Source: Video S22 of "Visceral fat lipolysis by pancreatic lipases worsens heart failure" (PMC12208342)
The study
The authors ask how digestive enzymes leaking from an injured pancreas act on neighbouring visceral fat, and whether this matters in heart failure. They use mice, human tissue and cultured cells exposed to purified enzymes.

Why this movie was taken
It is part of the cell culture experiments with purified enzymes. 3T3-L1 cells, differentiated into adipocytes until they had formed lipid droplets, are exposed to honeybee venom phospholipase A2 (HbPLA2, which acts on phospholipids) together with "lipase": human pancreatic triglyceride lipase fused to mCherry, plus its cofactor colipase. This file is a single panel showing only the brightfield channel, in grey, with no fluorescent marker; companion movies show the TO-PRO-3, LipidTOX Green and mCherry channels. Live imaging on a confocal microscope, 20x objective, one frame every 3 min; the printed clock runs from 00:00 to 06:00 (hours:minutes). No scale bar. The exact moment each enzyme was added relative to the first frame is not stated.

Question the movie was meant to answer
What, if anything, happens to the appearance of the adipocytes and their lipid droplets during exposure to both enzymes, and when?

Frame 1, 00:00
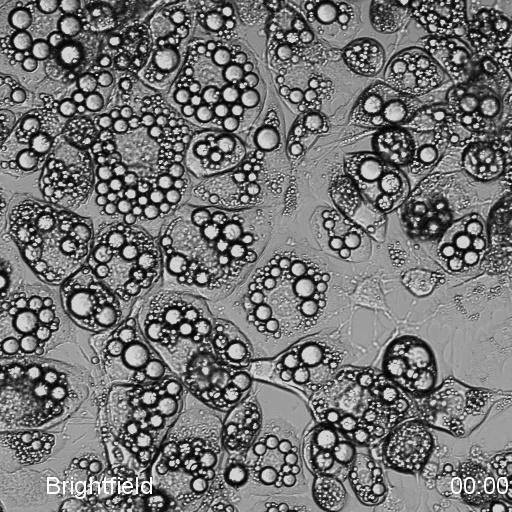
These 3T3-L1 adipocytes store triglyceride in droplets, each an oil core under a single layer of phospholipid and proteins such as perilipin. Normally the cell controls access to that oil: hormonal signals let its own lipases reach the core, and fatty acids leave at a regulated rate. The plasma membrane keeps outside enzymes away. In the gut, pancreatic lipase needs colipase to hold it on a lipid surface, and phospholipase A2 clears phospholipid that would block it. The experiment probably tests that partnership here: venom PLA2 hydrolyses membrane phospholipids, which might breach the cell and strip the droplet coat, letting lipase reach the triglyceride.

At clock 00:00 the adipocytes look intact and well loaded. Most hold many separate, smooth, round droplets of mixed size, multilocular as is typical of this line, often ringing a granular central region that probably contains the nucleus. The oil's high refractive index makes the droplets stand out without a label. Cell borders are sharp and continuous, and thin, flat, lipid-poor cells with fine processes lie between them. A few rounded, dense cells are present, perhaps loosely attached or already stressed. I see no widespread lysis or droplet breakdown, though brightfield cannot show membrane permeability or whether enzyme is already bound.

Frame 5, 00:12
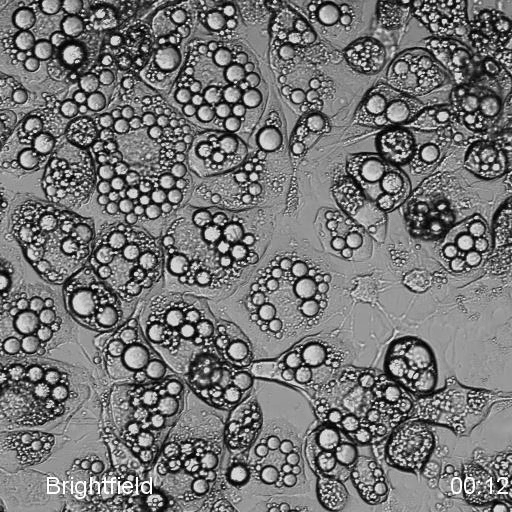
Lipase reaches the culture now. The companion mCherry movie of this field shows none in the medium at 00:09, then a flood of it between the cells at 00:12, held out of nearly every adipocyte. In the same three minutes, after no visible change up to 00:09, the small, thin cells in the sparse area pull in and become compact and granular with crinkled edges, and the spread cell beside the dark rounded adipocytes draws in its margins. Such quick, simultaneous contraction probably responds to the addition, through fluid movement or the enzyme solution. Membrane failure is not supported, because TO-PRO-3 does not enter these cells. A slight focus shift exaggerates some of the contrast. Pale material now lies beneath a dense rounded cell at the culture's upper edge; a local bleb is possible, but debris carried in with the fluid fits as well.

In the loaded adipocytes, the large droplets remain round, separate and about the same size. The stored oil is still intact although lipase is just outside, which suggests that the plasma membrane bars its way.

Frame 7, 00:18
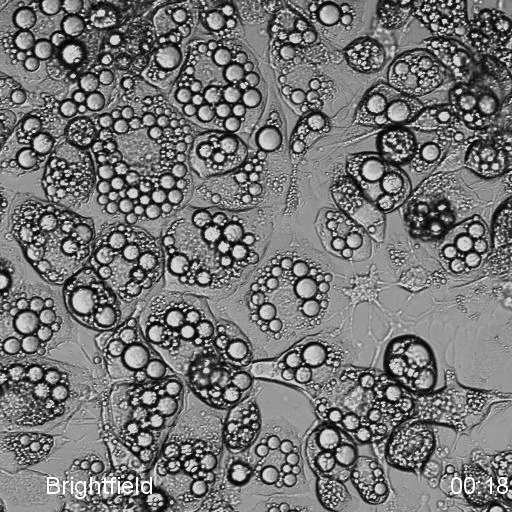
The first stored oil breaks down now, at least partly in cells that were already leaky. In the upper-left clump, a dense adipocyte's droplets blur at 00:15 and are rough debris by 00:18. Companion movies show that its nucleus held TO-PRO-3 from the first frame, and that lipase entered it within about three minutes of reaching the medium. A pocket in the crowded upper-right corner also turns granular by 00:18, and a single-droplet cell near the lower edge loses its smooth round outline as lipase gathers around it. Once the plasma membrane is open, lipase therefore seems to need little time to attack the oil. What opened these cells is unknown; earlier PLA2 action or ordinary culture damage could both explain it.

The thin, lipid-poor cells look as if they are recovering from their contraction. The star-shaped cell spreads again between its anchoring strands, and its compact neighbour flattens, while neither takes up TO-PRO-3. Elsewhere the large droplets stay round, separate and similar in size, although lipase fills the spaces around them.

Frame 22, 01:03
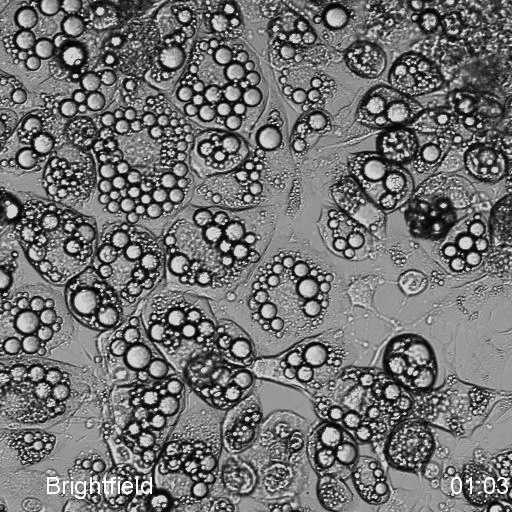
Lipid breakdown now takes loaded adipocytes one at a time. Near the lower edge, the small single-droplet cell is a pale, granular, swollen body by 00:24. Its neighbour shows the steps in order. A large, clear bleb rises by 00:30 as TO-PRO-3 begins to stain the nucleus in the companion movie, so its membrane is failing. Between 00:36 and 00:42 small droplets vanish while the largest one grows, which fits fusion. Lipase then spreads over the cell, and the largest drop, still round at 00:45, is a folded, shell-like body at 00:48. The remaining drops follow by about 00:57.

Loss of oil-like refraction within about three minutes in that drop fits lipase hydrolysing exposed triglyceride into fatty acids and monoglycerides; in digested oil emulsions these build layered phases inside the droplets (PMC6906996). Several loaded cells in the crowded upper corner have also become granular debris. The bleb disappears between 00:39 and 00:42, when the image is briefly disturbed and the lipase display changes, so a second addition is possible.

Most other adipocytes keep intact droplets although lipase has surrounded them since 00:12. Membrane breach, rather than the enzyme's arrival, is therefore the likely gate, though brightfield cannot separate the two enzymes' roles.

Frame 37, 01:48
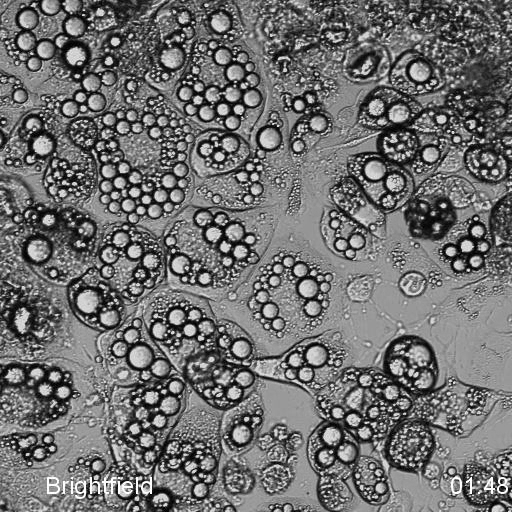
Droplet fusion now clearly comes before the oil breaks down, and before lipase is seen inside the cell. In the cell at the left edge, many separate droplets at 01:12 become a few by 01:18, dominated by one large, dark-rimmed drop. The companion mCherry movie shows lipase reaching the cell only as this happens and wrapping the large drop by about 01:27. The drop is notched by 01:30, and by 01:48 only an irregular remnant remains in a granular halo. Fusion suggests loss of the stabilising phospholipid and protein coat, probably through PLA2 or through lysophospholipids and fatty acids from dead neighbours. Lipase then hydrolyses the exposed triglyceride, with fatty acids and monoglycerides probably forming the granular material.

The adipocyte just above it follows, gaining one large drop by 01:42 while smaller droplets vanish. Its nucleus still excludes TO-PRO-3 at 01:48, so its droplets began to fuse before its membrane was detectably open to the dye. In the upper group, one cell's droplets merge and its rounded neighbour's contents fuse, then collapse inside a clear envelope.

Most central adipocytes keep separate droplets, so breakdown remains asynchronous. Brightfield cannot assign either step to one enzyme.

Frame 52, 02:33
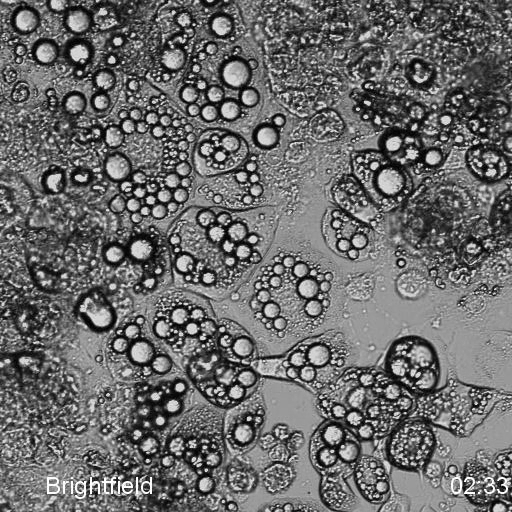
Droplet fusion followed by breakdown now recurs from cell to cell, and destruction closes in from two sides, the left and the upper right. Strong lipase-mCherry signal in the companion movie grows from about 13% of the field at 01:48 to 36% at 02:33 as a continuous, sharp-edged sheet. On the left side, an adipocyte with one large and one smaller drop loses its outline and holds a single thick-rimmed drop by 02:12. The drop stays round until 02:27 with lipase gathering beside it, then is notched by 02:33 as lipase reaches its surface. A liquid drop should be pulled round by surface tension, so a skin of fatty acids and monoglycerides may resist this, or product covering one side may hide the remaining oil. The multilocular cell below goes faster: separate droplets at 01:54, irregular lumps by 02:03, mostly granular material by 02:12.

The large ring-shaped adipocyte shows fusion beginning locally: big drops form on its flank beside the destroyed cells, while its other droplets remain separate and lipase has not filled it. Products spreading from dying neighbours, or a local breach, could start its coat loss, though nearness alone does not prove spread. Many central and lower adipocytes remain intact.

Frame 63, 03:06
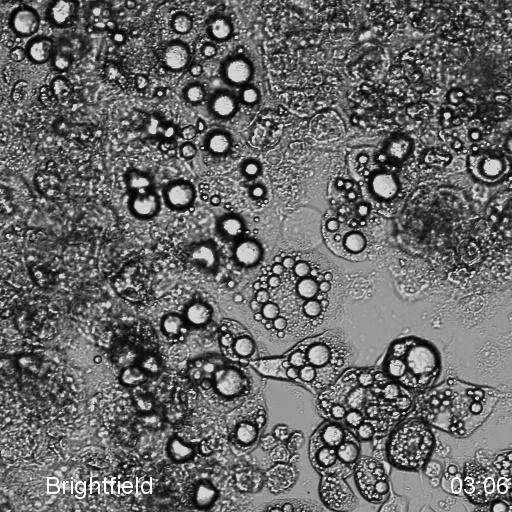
The fusion-then-digestion sequence has now swept through most of the central adipocytes that were intact at 02:33. The ring-shaped cell confirms local onset: its lower flank coarsens by 02:39, the opposite side keeps small droplets until about 02:54, and three large drops remain by 03:00, one already notched. The polygonal adipocyte beside it loses its sharp border around 02:48, then reduces its droplets to two round drops and a hollowed one by 03:06. An older pair of drops to its left merges by 02:39, indents by 02:45 and is a granular remnant by 03:06.

Fusion can also precede loss of the cell outline: a neighbouring cell gathers its droplets into one by 02:48 inside a clear envelope that fades only later. The companion movies show no TO-PRO-3 in it at 02:48, only a trace from 02:54, and lipase held out until about 03:03. Droplet fusion therefore does not need lipase in the cell; PLA2 or small lipid products crossing the membrane may start it.

Loss spreads inward from the left side and from the upper right, and strong lipase signal covers more than half the field by 03:06, perhaps helped by released fatty acids. Yet the central-right multilocular cell, close to this damage, is almost unchanged, so individual resistance still matters.

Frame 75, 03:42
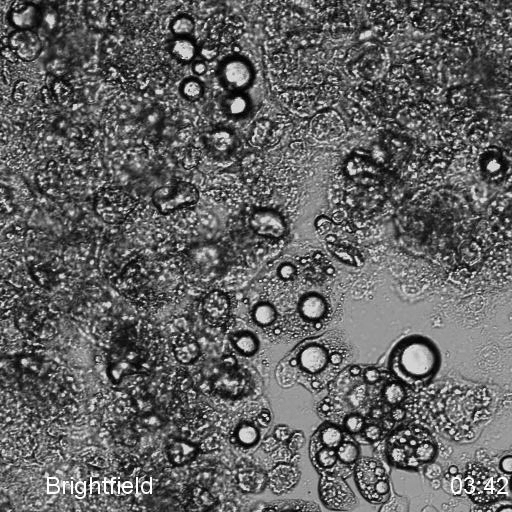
The resistance of the central-right multilocular adipocyte proves to be only a delay. Its droplet ring fuses abruptly between 03:18 and 03:24, leaving a few large drops. The companion movies show no TO-PRO-3 in its nucleus and no strong lipase signal inside it up to 03:42, so the droplet coats fail before the membrane is detectably open. Such sudden fusion after hours of stability suggests a threshold, probably in the coat. The largest drop takes in another by 03:33, is deeply indented at 03:36, then is round again by 03:39 and about a quarter smaller, leaving a granular patch where it had been. Its oil was still liquid, so this indentation was not held by a stiff skin; part of the drop was probably converted and shed.

The thin polygonal cell at the lower right loses its sharp border by 03:12 and is granular by about 03:30 as lipase fills it, so less stored oil probably means a shorter fusion phase. To the left of the central cell, two bare drops merge by 03:12, then become a folded, elongated body that stays out of round to 03:42, so some drops do stiffen.

Fusion now reaches the lower group: the dark-rimmed cell holds one large drop, and the finely packed round cell coarsens by 03:42. A three-droplet cell just beside them remains intact.

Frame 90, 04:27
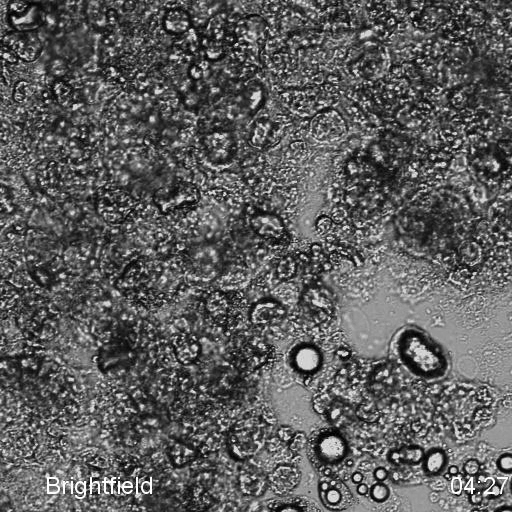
The sheltered adipocytes in the lower group now enter the same sequence. The three-droplet cell holds its droplets apart until 04:12, then fuses them into one large drop by 04:18. The finely packed round cell opens into a few drops, two elongated by 04:27. Several drops of the multilocular cell between them distort by 04:12, and mostly granular material remains by 04:27.

Fused drops wait for lipase, then convert quickly. The largest sits inside a clear envelope, probably its plasma membrane, and stays round and free of strong lipase signal until 04:18, although lipase already covers the cells beside it. At 04:21 lipase is on the drop, which abruptly becomes elongated and rough while still bulky. The envelope, more than slow work at the oil surface, therefore probably sets the delay. A product skin may then hold the new shape. The old upper drops deform together from 03:48 and are largely remnants by 04:12, perhaps through shared exposure.

A faint, round vesicle appears by 04:06 beside a collapsing drop, possibly a membrane bleb or swollen lipid product. One neighbouring drop remains round, so timing still varies.

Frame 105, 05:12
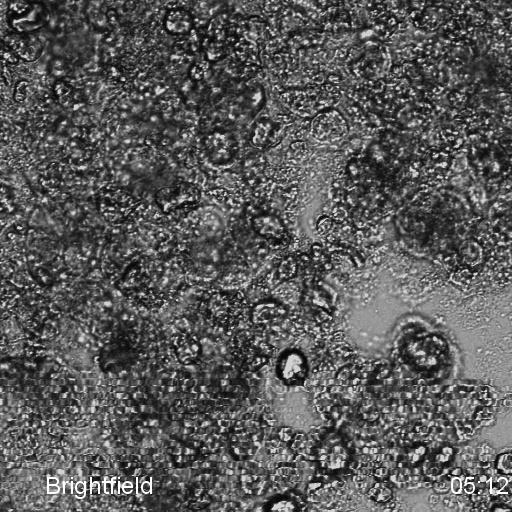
The last clear oil drops are now being converted. The lower fused drop is indented by 04:36, its bright core shrinks by 04:48, and it is granular by about 05:09, before image blockiness obscures the lower cells. The small round drops near it distort and are mostly lost by 04:57, perhaps because their high surface-to-volume ratio favours lipase. The bare drop that had stayed round grows a granular cap on one side by 04:33, is egg-shaped by 04:42 and notched by 05:06, so it was delayed, not resistant.

The largest drop keeps much of its bulk as it changes from an elongated body to a lumpy, lobed mass by 04:42. A pale, scalloped fringe then spreads from it through 05:12. This may be hydrated fatty acids and monoglycerides swelling outward as layered phases, though detached membrane or a focus halo is possible.

Adipocytes destroyed earlier remain as nearly unchanged granular remnants, suggesting that these products collect locally instead of dispersing. In the companion movie many remnants still bind LipidTOX, over about 8% of the field against 15% at the start, so losing the look of an oil drop does not mean that all the lipid has gone.

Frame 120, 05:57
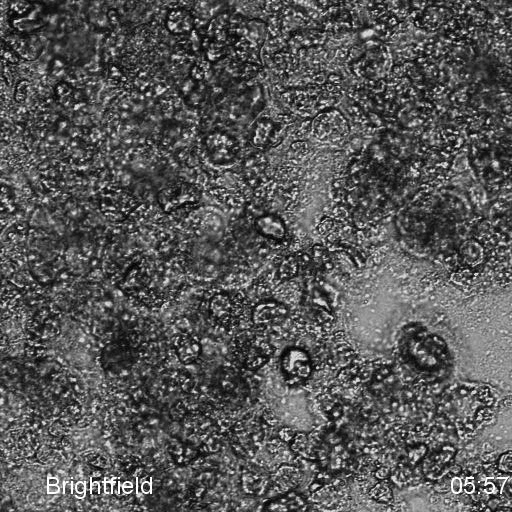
Breakdown is now nearly complete and has slowed to the last refractile drops. The bare drop notched at 05:06 shows digestion from one side: a granular lobe grows inward from the notch until, by 05:57, the bright core is a crescent around it, while the drop's outer size barely changes. Lipase is probably working fastest where the surface skin was first disrupted, with products replacing oil in place. Below it, the bottom-edge drop loses its clear core, and the nearby paired remnants become more ragged.

The largest mass becomes more compact as its pale fringe fades into a diffuse border, and fine particles build up in the cell-free spaces. I earlier suggested that products stay local, but some may disperse as small lipid particles, though settling debris or a focus drift could contribute. One central remnant becomes smooth and spindle-shaped around 05:40, perhaps as its product phases reorganise. No intact loaded adipocyte remains recognisable, and none re-forms.

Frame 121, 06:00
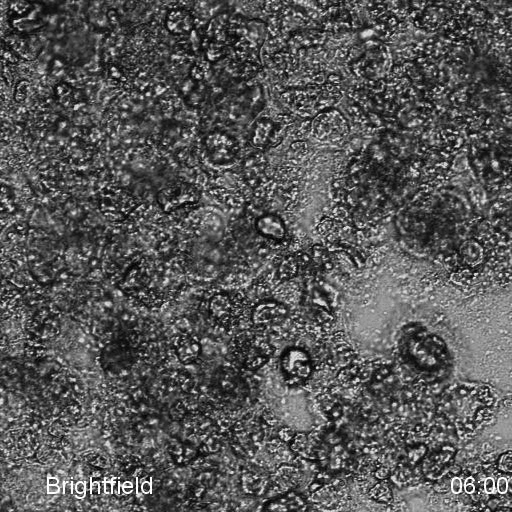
The system has all but come to rest. Over these last three minutes no remnant visibly changes, and the half-converted bare drop keeps the same bright crescent around its granular lobe. Its remaining core, possibly untouched triglyceride, suggests that conversion is not quite complete. Slow progress here may mean that a product skin limits lipase's access to the oil, or that the enzymes are losing activity, but three minutes is too short to tell.

The culture ends as granular remnants and fine particles, with no recognisable intact, loaded adipocyte. I have called this material fatty acids and monoglycerides, but it could also include calcium soaps formed with calcium in the medium, as in the fat necrosis of pancreatitis. Brightfield cannot identify it. In the companion movies LipidTOX still marks about 7% of the field, half the starting area, and its brightest bodies nearly all hold TO-PRO-3 too. A nucleic-acid dye in lipid bodies suggests altered material that takes up dyes, so neither dye measures the triglyceride left. The movies support droplet fusion, lipase entry and loss of oil-like drops, at different times in different cells, but without single-enzyme conditions they cannot show which enzyme drives each step.

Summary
Adipocytes keep triglyceride behind two phospholipid barriers: the plasma membrane and the monolayer coating each droplet. In other work, pancreatic lipase, anchored by colipase, digests triglyceride best once phospholipid is cleared from its surface. Here intact, multilocular adipocytes (00:00) failed in an asynchronous sequence. Lipase entered the medium between 00:09 and 00:12, as the companion mCherry movie of the same field shows, and thin, lipid-poor cells briefly contracted, then spread again. A cell already open to TO-PRO-3 lost its droplets by 00:18, while adipocytes beside others like it kept theirs for hours with lipase all around them. Loaded cells then fused their droplets into a few large drops, first seen at 00:36–00:42, often before TO-PRO-3 or strong lipase signal appeared inside. When lipase reached these drops, most notched and turned granular within minutes. This swept in from the left and upper right, through most central cells by 03:06, and reached the lower group by 04:27. At 06:00 one partly converted drop persisted among granular remnants. PLA2 probably weakened membranes and droplet coats, letting lipase turn oil into fatty acids and monoglycerides, but these movies identify neither PLA2's part nor the products.

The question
The adipocytes lose their borders, and their droplets fuse and then lose their oil-like appearance, leaving granular material. The first droplets break down between 00:15 and 00:24, and the first clear fusion comes at 00:36–00:42. Most central adipocytes convert between about 01:12 and 03:42, and the lower group between 03:42 and 05:12. By 06:00 no intact loaded adipocyte is recognisable (compare 00:00, 01:03, 03:06, 04:27 and 06:00). For appearance and timing within this field, the movie answers clearly. Lipase's arrival is dated to 00:12, but PLA2's is not, and without untreated or single-enzyme conditions in this field neither enzyme's contribution can be assigned. Lipolysis is inferred: LipidTOX still marks about half its starting area at 06:00, and it may also bind the products.

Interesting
1. Neighbouring adipocytes fail hours apart, and fusion can come first. The central-right cell fused its droplets around 03:18–03:24, yet TO-PRO-3 appeared only about 03:51 and strong lipase signal about 03:57. The order is clear within the dyes' sensitivity; that PLA2 or small lipid products crossing the membrane start it is a guess. PLA2 without lipase, heat-inactivated PLA2 and a label for the droplet coat would test it.

2. Fused drops stay round until lipase arrives, then deform while keeping much of their bulk. Some rounded up again after losing material (03:36–03:39), whereas others stayed misshapen, and one still held a bright crescent at 06:00. I am moderately sure that products stiffen some drops, less sure that they limit digestion. Adding albumin to bind fatty acids, varying calcium to test for soaps, and Raman imaging of the drops would help.

3. Loss spread inward from the left and upper right, and in the companion movie lipase advanced as a continuous, sharp-edged sheet, even across cell-free areas, from about 13% of the field at 01:48 to 80% at 03:42. Since lipase was already in the medium, the sheet probably marks lipid products that bind it, and these might injure neighbours; I am moderately confident of the first and unsure of the second. Albumin, a lipase inhibitor such as orlistat, or sparse plating could separate these.

